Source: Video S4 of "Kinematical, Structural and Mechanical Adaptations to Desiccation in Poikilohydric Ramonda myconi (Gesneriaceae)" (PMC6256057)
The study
The authors take R. myconi (Gesneriaceae), a desiccation-tolerant plant, through dehydration-rehydration experiments and examine its leaf movements, form, anatomy and petiole mechanics. They also film cut-off leaves and leaf parts.

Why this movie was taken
It is one of the manipulation experiments on detached leaves. The lamina parts of a cut-off leaf were excised, so that the venation system could be observed without them. In the water-tank setup described for whole cut-off leaves, samples were air-dried in an empty tank, which was then flooded with tap water; images came from USB microscope cameras with spotlights, from lateral and top views, at 12 frames per hour, and were made into time-lapse videos. It is not stated whether exactly these settings apply here, which view this is, or where in the file any flooding happens. Single greyscale view, no stain or fluorescent marker, no printed clock or scale bar.

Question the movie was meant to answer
What, if anything, does the venation system do by itself when its water content changes, once the lamina has been removed?

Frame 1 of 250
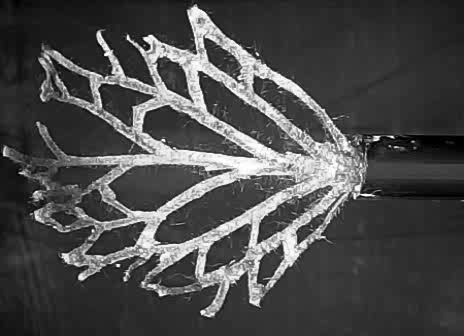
The vein network of a *Ramonda myconi* leaf stands here without its blade: a midrib and lateral veins fan out from the leaf base, where a dark holder grips it, and smaller cross-veins still tie neighbouring laterals into open meshes. Each strand is more than xylem and phloem. The ribs are broad and hairy, so they probably keep their epidermis and a jacket of ground tissue around the vascular bundle. In an intact leaf, the veins carry water and sugars and brace the blade, their living parenchyma stiffened by turgor. In hypocotyls of a relative, *Monophyllaea*, parenchyma cells change size most on drying while epidermal and vascular cells hardly do (PMC5792897). In *Spathiphyllum* petioles, vascular fibres even hold the length constant (PMC12722063), but *Ramonda* ribs need not: detached ribs laid flat in another film of this study shorten by more than half. If tissues on the upper and lower sides shrink unequally, a rib would bend as it dries and straighten as it rewets, with no need for growth or living motor cells. Excising the lamina tests whether the ribs can do this alone or are merely pulled by shrinking mesophyll.

The network now looks hydrated, or close to it: the main ribs are plump, nearly straight and widely spread. Only some fine distal ends hook or twist, perhaps from cutting or early drying at exposed tips. One frame cannot establish water content or movement.

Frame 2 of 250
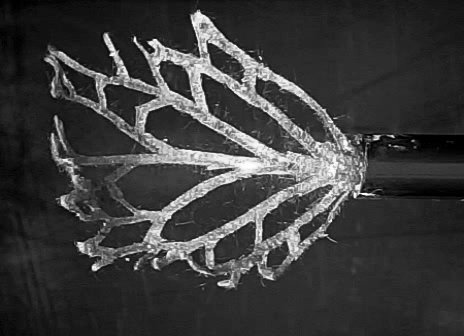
The vein network is bending without a blade to pull it, and the movement starts at its free ends. Within one frame interval (about five minutes, if the stated rate applies), the distal midrib and its branches draw back toward the base and tilt out of their former plane, so they look foreshortened and dimmer. The outer laterals on one side of the midrib curl in toward it, hooking their cut ends; those on the other side move much less. The leaf base and proximal ribs hardly shift, so this is not the whole sample slipping.

The likely cause is early drying. Thin distal strands have much surface for little volume and fresh cuts, so their parenchyma probably loses turgor first, shrinking more on one face than on the other. The main ribs show no clear thinning. Limp tips sagging under their own weight could contribute, though the tight hooking of several ends suggests curling by uneven shrinkage.

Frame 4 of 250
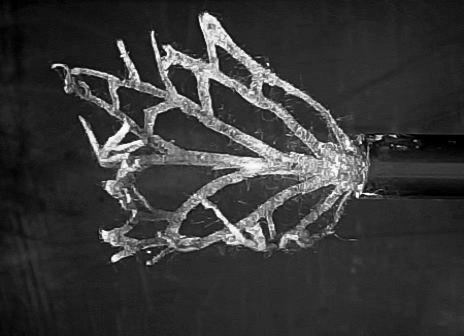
The vein network is now rolling itself up, so the ribs can clearly generate curvature without mesophyll pulling on them. The distal midrib has curled out of the plane toward the viewer and back over itself: its terminal branches, which pointed outward, now partly point toward the base and cross in front of a neighbouring lateral. A marginal strand on the more strongly curling side likewise swings over the adjacent ribs. The laterals on the other side, nearly still before, now draw in and hook at their tips, while the base holds its place.

This weakens the sagging idea, because limp tips would hang rather than fold back on themselves. The face toward the viewer is probably shortening more than the opposite one, as its parenchyma loses water and stiff xylem or less shrinkable tissue resists. Several distal strands look slimmer, which fits drying, though tilt may contribute. Bending continues through both frame steps and begins to involve thicker ribs, perhaps following water loss inward from the thin ends.

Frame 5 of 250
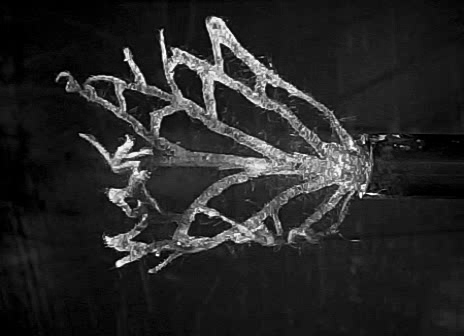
The vein network keeps rolling inward, now by bending of whole ribs as much as hooking of tips. The distal midrib steepens: its outer part darkens and foreshortens where it turns out of the plane, while its terminal branches stay bright and shift toward the opposite laterals. They no longer cross the neighbouring lateral, so the tip is twisting as well as folding back. The less curled half follows, its tips drawing toward the base and one thin distal strand bowing into an arch. On the other side, the outermost rib pulls in closer to the midrib.

Several ribs look slightly slimmer and rougher, consistent with parenchyma losing water and shrinking unevenly across the rib. Where cross-veins join unequally shrinking strands, this could convert bending into twist and buckle the thin ones. The base and proximal ribs still barely bend, probably because thicker ribs lose water more slowly and resist curvature. The whole scene also dims in this interval, so darkening alone does not prove tissue change.

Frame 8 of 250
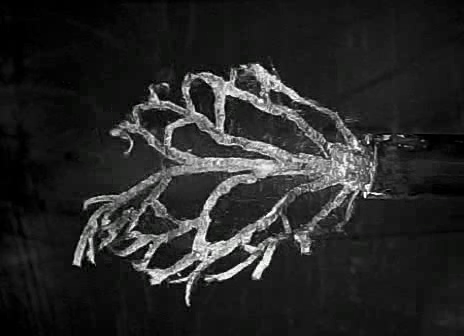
The vein network is now bending in opposite ways in its two halves, so one simple inward roll no longer describes it. On the side that curled first, the folded ribs swing back out: the marginal strand that lay over its neighbours now points away from them, and the distal midrib, at its most end-on one frame after the last note, sweeps sideways into view with its branches outward again. Meanwhile the other half tightens, its tips hooking and its outermost rib drawing toward the base, increasingly slim and rough.

Continued curling there makes general rewetting unlikely. Probably one face dried and shortened first, then the opposite face caught up and reversed the bend. Alternatively, twisting midrib tissue or tension through the cross-veins could swing that half round. My earlier idea of persistently greater shortening on the viewer's face is therefore too simple. The base remains steady, placing the motion in the ribs themselves.

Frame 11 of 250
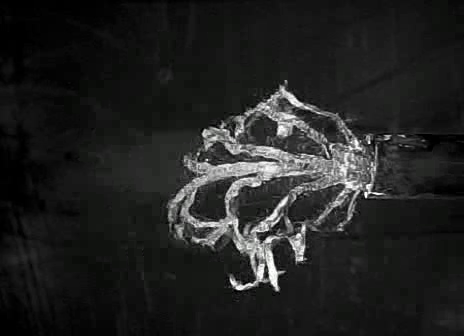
The vein network is contracting into a cupped bundle, with both halves now rolling the same way, so the opposed bending I described was a passing phase. Over three steady steps, its reach from the base shrinks by roughly a third, mostly by curling: the distal midrib arches into a hoop, and the laterals on both sides pull their tips inward. The folded ends dim and blur, and some show through open meshes behind sharper strands, so they are probably curling away from the viewer, opposite to the first roll.

This supports the two-stage idea: the face that lagged has probably lost water and now shortens more. The ribs may also be shortening as wholes, because the midrib's straight stretch between base and first fork is now about a tenth shorter than at the start, although a slight tilt could mimic that. Ribs look slimmer and grooved, as if their soft tissue were collapsing around the bundles. Cross-veins appear to keep neighbouring ribs coupled, which may help them roll together. The curvature now reaches thick ribs, whereas the base hardly moves. Air-drying explains this best, though rewetting of one face cannot be excluded.

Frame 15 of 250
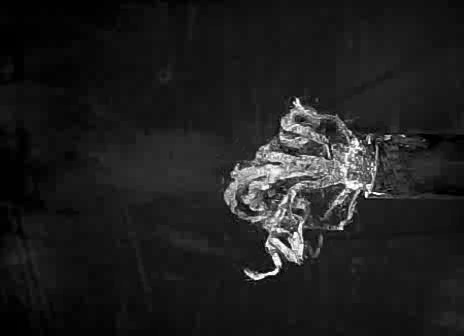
The vein network is closing into a tight fist, and the closure is slowing. Its reach from the base falls by roughly another quarter to a third, most in the first step and least in the last. The midrib's hoop tightens into a coil, with the neighbouring lateral rolling up inside it, while laterals of the opposite half fold into stacked loops. The gaps between the central ribs narrow, so bending now packs together thick ribs that earlier stayed spread. Dim tips keep sliding behind sharper ribs, supporting a roll away from the viewer.

The thinnest marginal strands swing as they are carried along and fold only a little further. They are probably near dry and setting stiff, whereas parenchyma in thicker ribs is still losing water and shrinking. Slowing could mean that this water is running low, or that touching coils and stiffening walls resist. Nothing unfolds, so continued drying remains likelier than rewetting.

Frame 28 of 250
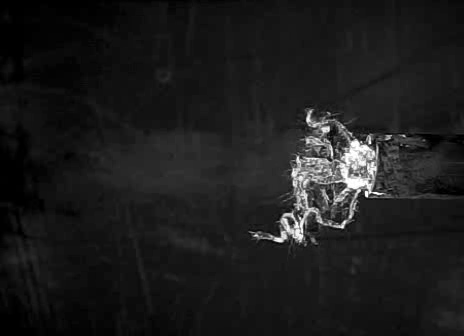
The vein network finishes most of its closure here as drying reaches the thick central ribs. Its reach from the base falls by a little under half, steadily at first and then ever more slowly, until the last steps barely move it. The midrib's coil slips from view and the central ribs now end bluntly, so they have probably rolled over behind themselves, away from the viewer. What remains visible of them is short, narrow and wrinkled, with hairs standing out clearly, as expected if ground tissue has collapsed and the ribs have shrunk along their length as well as in girth.

The marginal strand is drawn inward but largely keeps its zigzag shape, which supports its having dried and set stiff earlier. The tissue at the leaf base brightens progressively, most strongly late on, while hardly moving. Drying may be reaching it last, leaving crumpled, air-filled surfaces that scatter light, but a tilt toward the lamp could do the same. The slowing suggests that little shrinkable water remains, or that the packed coils block further bending.

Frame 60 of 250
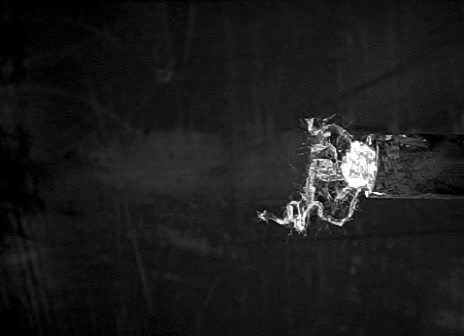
The vein network completes its closure and then comes to rest, probably because its tissue water is approaching balance with the surrounding air. The central ribs make the last real movement: their blunt, rolled ends draw closer to the base, shortening the visible stretch by roughly a third. Most of this happens in the first half of the interval, and almost nothing moves later.

The marginal strand shifts inward with them but keeps its zigzag, apart from slight twisting at its tip. This fits a strand already set stiff and carried by thicker ribs that dried later. The outer rib on the other side also settles slightly inward.

The leaf base brightens further and levels off at about the same time, consistent with late drying there, although image saturation could hide later change. The resting shape does not spring open, so the closed state is stable without a blade. Nothing suggests rewetting yet; whether exhausted shrinkage or packed coils stopped the motion remains unclear.

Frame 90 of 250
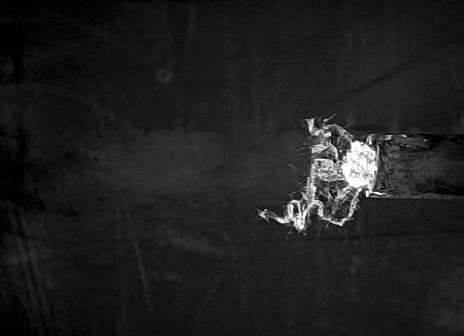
The vein network holds its closed shape without visible movement, about two and a half hours at the stated rate, so its tissue water has probably come close to balance with the air. The blunt, rolled ends of the central ribs, the zigzag marginal strand and the outer rib opposite all keep their positions. The ribs do not visibly thin further, and the leaf base stays as bright as before, though saturation could hide small changes there.

This bears on why motion stopped. Packed coils could block the central ribs, but the marginal strand's tip is free to move and is also still. That favours little shrinkable water remaining, with dry, stiffened walls keeping the curvature locked in, although jamming may still add to it in the bundle. Nothing relaxes or opens, so there is no sign of rewetting. Whether the ribs can reverse this closure remains untested so far.

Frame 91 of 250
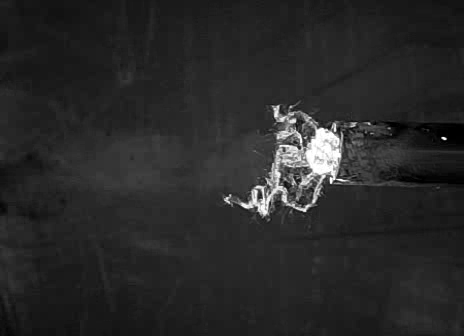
The vein network does not bend in this interval and stays locked in its dried, closed shape. The ribs, leaf base and holder all jump together, and the background shifts too, so the camera or tank was moved; this is not a response of the plant. Relative to the base, the blunt central ribs, the zigzag marginal strand and the outer rib opposite keep the same form and spacing. Even the free tip has not visibly sagged or swung to a new angle, as expected of a strand held by dry, stiff walls, although a gentle shift would be a weak test of stiffness.

The disturbance may mark handling before or during flooding, but the frames do not show water reaching the tissue. The ribs remain thin and wrinkled, their hairs still stand out, and the base still scatters light strongly. If water has just arrived, parenchyma has not yet swollen enough to unfold the ribs.

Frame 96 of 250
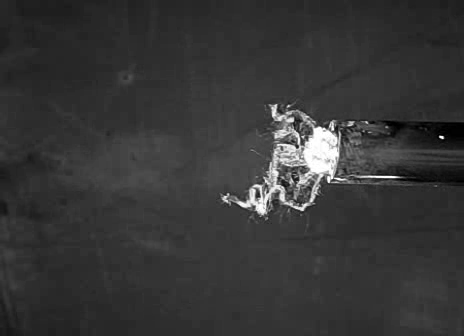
The vein network stays locked in its dried, closed shape for about another 25 minutes at the stated rate. The blunt central ribs, the zigzag marginal strand with its free tip, and the outer rib opposite keep their form and spacing. They shift slightly together with the leaf base, so no rib is bending.

The whole scene brightens in the second step and stays so, and a new glint appears along the holder in the last step, which points to changes of lighting or surroundings, possibly linked to more handling. The brighter leaf base is therefore not evidence of further drying. The tissue itself gives no sign of water uptake: the ribs do not thicken, the hairs still stand out, and no bubbles or suspended specks appear around them. The collapsed parenchyma probably remains dry, and the disturbance seen earlier has not, by itself, released the curvature held by its stiff walls.

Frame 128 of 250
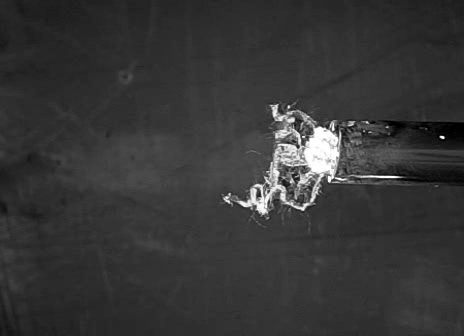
The vein network stays locked in its dried, closed shape for nearly three more hours at the stated rate. The blunt central ribs, the zigzag marginal strand and the outer rib opposite keep their folds and spacing, apart from a marginal drift toward the base. The ribs do not thicken, and the leaf base stays saturated, so small changes there would be missed.

The only clear movement is in single hairs: one beside the central ribs goes gradually from nearly straight to a shallow arc, and some below the marginal strand shift their curve. Such thin, dead or dry cells probably respond to slight changes in humidity or last traces of drying that are too weak to bend a rib.

This long stillness makes it unlikely that the earlier disturbance marked flooding, since wetted parenchyma should have begun swelling by now. The curvature is evidently stable in the dry state, and its reversibility remains untested.

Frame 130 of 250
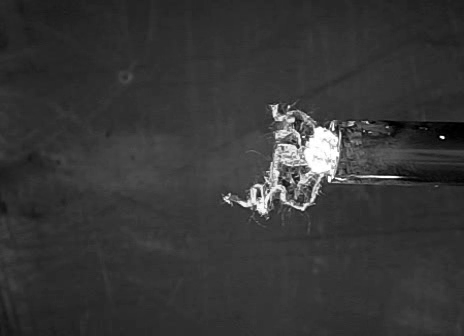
The vein network does not visibly change over these two intervals, about ten minutes at the stated rate. The central ribs, the zigzag marginal strand with its free tip, and the outer rib opposite keep their folds and spacing, and the ribs do not thicken. The fine hairs, which would probably respond to moisture before any rib, also hold their curves within the limits of image clarity.

The tissue is therefore probably still dry and near balance with the air, with stiff, collapsed walls around the xylem keeping the curvature in place. So short a pause adds little to the long rest already seen, and whether water can reopen the ribs remains untested.

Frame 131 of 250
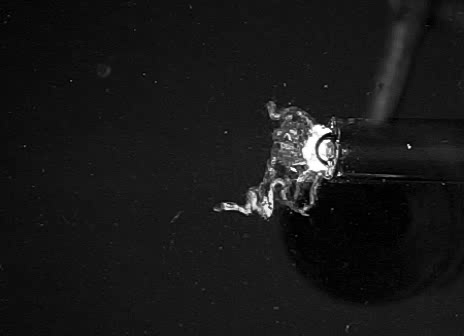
Water has now reached the vein network, and the thinnest strand is already responding while the thick central ribs stay folded. Suspended specks and a round bubble at the leaf base show that the tank was flooded between these frames, which confirms that the earlier disturbance was not flooding.

The free end of the marginal strand looks smoother and plumper and reaches slightly farther out, so its collapsed walls and parenchyma are probably taking up water and swelling. Its zigzag persists, however, and buoyancy or water flow could account for some of the shift. Having a large surface for its volume, this strand should wet first, just as it seemed to dry first.

The central ribs dim and their hairs almost vanish, largely because water replaces air around and perhaps within the tissue, reducing light scatter; this alone does not show swelling. The leaf base, by contrast, stays bright wherever the bubble does not hide it, so dry, air-filled surfaces were probably not the main reason it brightened while drying; pale tissue turned toward the lamp fits better. The central ribs' retained curl suggests that water has not yet restored enough volume across their thicker tissue to unbend them.

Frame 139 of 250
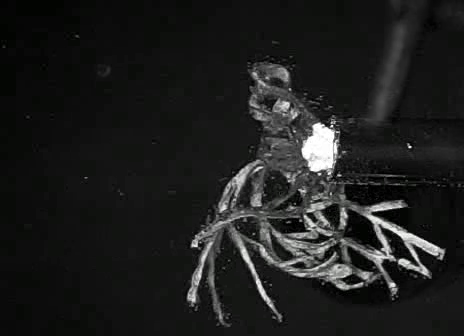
The vein network is unrolling in water without its blade, so the ribs' closure is reversible at least in part. The marginal strand opens first: its zigzag loosens into a folded bundle, then spreads into a bowed rib with straight side branches. My earlier picture of one simple zigzag strand was wrong; it was a folded, branched rib. The packed central strands follow more slowly, then fan out abruptly alongside the holder in the last third of the interval. On the opposite side, the outer rib lengthens outward and its loops begin to open.

The strands become broader and smoother, so water is probably refilling collapsed walls and parenchyma and lengthening the ribs again, most on the face that had shortened most. The late burst suggests that packed coils had held one another until swelling freed them. Buoyancy may help, but flow alone poorly explains this staged straightening. Many distal branches are nearly straight while the thicker ribs near the base still bend back, probably because water fills them more slowly.

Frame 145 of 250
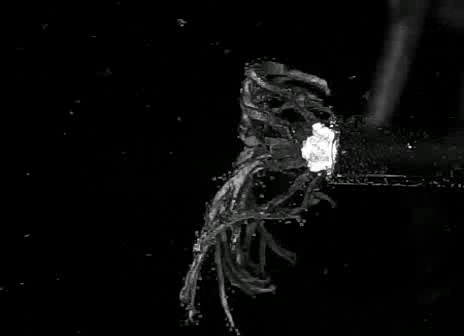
The vein network is probably still unrolling, with its central ribs now swinging through depth as they uncoil. The branches beside and below the holder still pointed toward the leaf base, so the earlier fan was only a halfway stage, not a nearly open one. Its last tangled loops come apart first. The freed forks then shorten steadily back past the base and dim while staying mostly straight, as expected if they swing away from the viewer, reversing the earlier roll. Re-curling could also shorten them, but straight tips and continued immersion argue against it; the late overall darkening exaggerates the loss.

The opposite half lags by a step: its compact loops spread into an open mesh, fastest midway, and a rib emerges pointing toward the base. Swelling parenchyma is probably lengthening the shortened face of the thick proximal ribs, so small angle changes there sweep the distal branches far. The marginal rib's free branch also swings outward, away from the base.

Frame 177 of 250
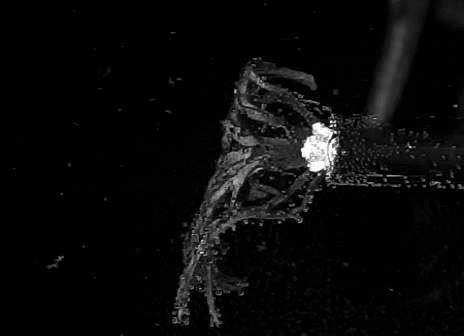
The vein network finishes a fast phase of unrolling, then nearly stalls while still partly closed. By the first step, the central forks have withdrawn behind the marginal rib, leaving a dim hooked bundle and a folded loop nearer the base. Soon afterward, dim strands appear just beyond that rib's outer side. This supports my view that they swing outward behind it rather than re-curl. The opposite half also loses its overlapping branches and opens into a clearer mesh.

The outward swing peaks about an hour into the interval. For the remaining hour and a half at the stated rate, the dim strands slip slowly back behind the marginal rib, while that rib itself hardly moves. Thin walls and easily wetted tissue have probably taken up most of their water, while thick proximal ribs swell slowly and still hold their backward bend. Uneven late swelling or changing lift could turn the bundle back slightly; incomplete turgor recovery or lasting deformation could also limit opening.

Bubbles accumulate along the ribs, but also on the holder, so degassing tap water is likelier than photosynthesis; displaced tissue air may contribute. Their buoyancy could affect thin strands.

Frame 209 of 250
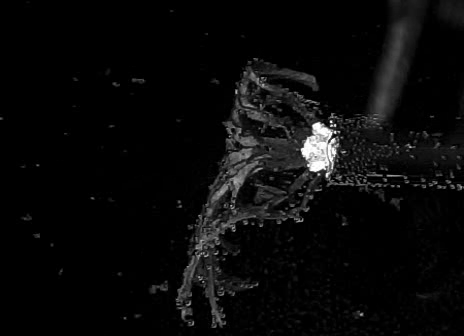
The vein network has almost stopped opening, although it remains under water and its thick ribs are still partly closed. Over about two hours and forty minutes at the stated rate, the ribs neither visibly thicken nor straighten further, and the central ribs still bend back close to the base. Water uptake has probably nearly levelled off in the accessible tissue. Poorly refilled or permanently deformed ground tissue may hold the remaining bend.

The slight movement that continues runs inward, and the marginal rib's tips now join it: they edge toward the base side, while the dim strands finish slipping behind that rib's outer edge and their inner tips reach a little farther out from behind it. The central strands are thus shifting as a bundle, not swinging steadily open. Late, uneven swelling in the proximal ribs could turn them slightly, but changing lift from attached bubbles or slow wall relaxation could do the same. Continued immersion makes re-drying an unlikely cause.

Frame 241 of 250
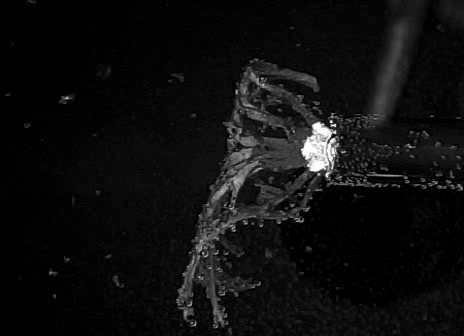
The vein network has nearly come to rest under water, still partly closed, with almost no change over another two hours and forty minutes at the stated rate. The central ribs remain bent back close to the base, the opposite half keeps its open mesh, and no rib visibly thickens. The marginal rib's tips still creep inward, but at a little over half their earlier pace and by much less than a strand's width. Attached bubbles persist in much the same places, so they neither reveal a new response nor exclude a steady lift on thin strands.

Water uptake has probably stopped driving much movement. The remaining bend may reflect parenchyma that has not regained turgor, walls deformed by drying, or entangled ribs; slower recovery beyond this movie is also possible. Long drying alone could cost this much: *R. myconi* leaf-stalk pieces regain their fresh weight after up to two hours of drying, but not after four or eight (PMC5792897). The ribs closed and partly reopened without a blade, but they have not regained the spread, nearly straight form they began with.

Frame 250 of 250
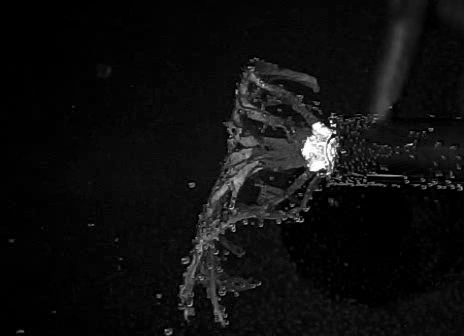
The vein network stays at its underwater resting shape, partly reopened, for about 45 minutes more at the stated rate. The central ribs remain bent back near the base, the opposite half keeps its mesh, and no rib visibly swells, so water uptake has probably stopped driving movement.

Only the last step differs: round bubbles float free beside the marginal rib, its distal tips carry fewer, and they shift slightly toward the base side. So sudden a change points to bubble release or disturbance of the water, not tissue swelling. It also tests buoyancy weakly: with some lift gone, the ribs neither collapse nor recoil, so their shape is probably set mostly by their own tissue, although many bubbles remain.

Overall, the ribs rolled up during drying and partly unrolled in water without a blade, so they can generate this movement themselves. Unequal shrinkage and swelling between a rib's two faces remains an inference, and the incomplete recovery remains unexplained.

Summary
The ribs of this bladeless *Ramonda* leaf probably act as bending beams whose two faces shrink and swell unequally with water. They need not have a core of fixed length: detached ribs laid flat in another film of the study shorten by more than half as they dry, and the straight base of the midrib here shortens by about a tenth early on. Times assume five minutes per frame.

The network began spread and nearly straight. Bending started at thin distal strands within one interval, partly toward the viewer. By about 50 minutes (frame 11) both halves were rolling, probably away from the viewer, into a cupped bundle. Thick central ribs followed, and closure was mostly complete by about 2.3 hours and at rest by about 5 hours. The slim, wrinkled ribs held that shape until about 10.8 hours, through a camera or tank shift (frame 91).

Flooding between frames 130 and 131 started reopening. Marginal strands spread first and packed central ribs followed; most unrolling was over within about 1.5 hours. The central strands swung farthest out near frame 157, then slipped back a little. The network nearly stalled, still partly closed at about 20.75 hours (frame 250).

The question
The venation moves by itself. Without lamina, it rolled up during apparent air-drying (frames 1–60), kept the closed form while dry (60–130), and partly unrolled once under water (131–about 150). Shrinking mesophyll is therefore not needed for either direction of movement.

The movie answers clearly that the veins can move, but only partly how completely and by what means. Frames 139–250 show partial reopening, although a single view hides movement in depth. A whole cut-off leaf in another film of the study reopens to a spread blade, so the lamina, or an undamaged leaf, may help recovery; these are different samples. Buoyancy and bubbles may have helped opening. Water content was not measured, and the tissue responsible is not visible.

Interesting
1. Distal ribs first folded toward the viewer, then swung back and rolled the other way (frames 2–11). One face may dry before the other, or cross-veins may transmit twist. I am fairly sure of the reversal, less of its depth direction. Two-view filming of single ribs, with one face sealed by grease, would test this.

2. Proximal ribs stayed bent for hours under water. Excision or fast drying may have damaged parenchyma, walls may have deformed, or entanglement may block opening. Length of drying may matter: *R. myconi* leaf-stalk pieces regain full weight after up to two hours of drying but not after four or eight (PMC5792897), and this network was dried for about eleven. The residual bend is clear, its cause unknown. Short versus long drying, viability staining, separated ribs and killed controls would distinguish these; killed ribs that still move would indicate a passive mechanism.

3. Single hairs curved while the dried ribs stayed still (frames 96–128). They may respond to small humidity changes, perhaps affecting surface wetting; I am unsure, since air currents or static could do this. Humidity steps on isolated hairs would test it.

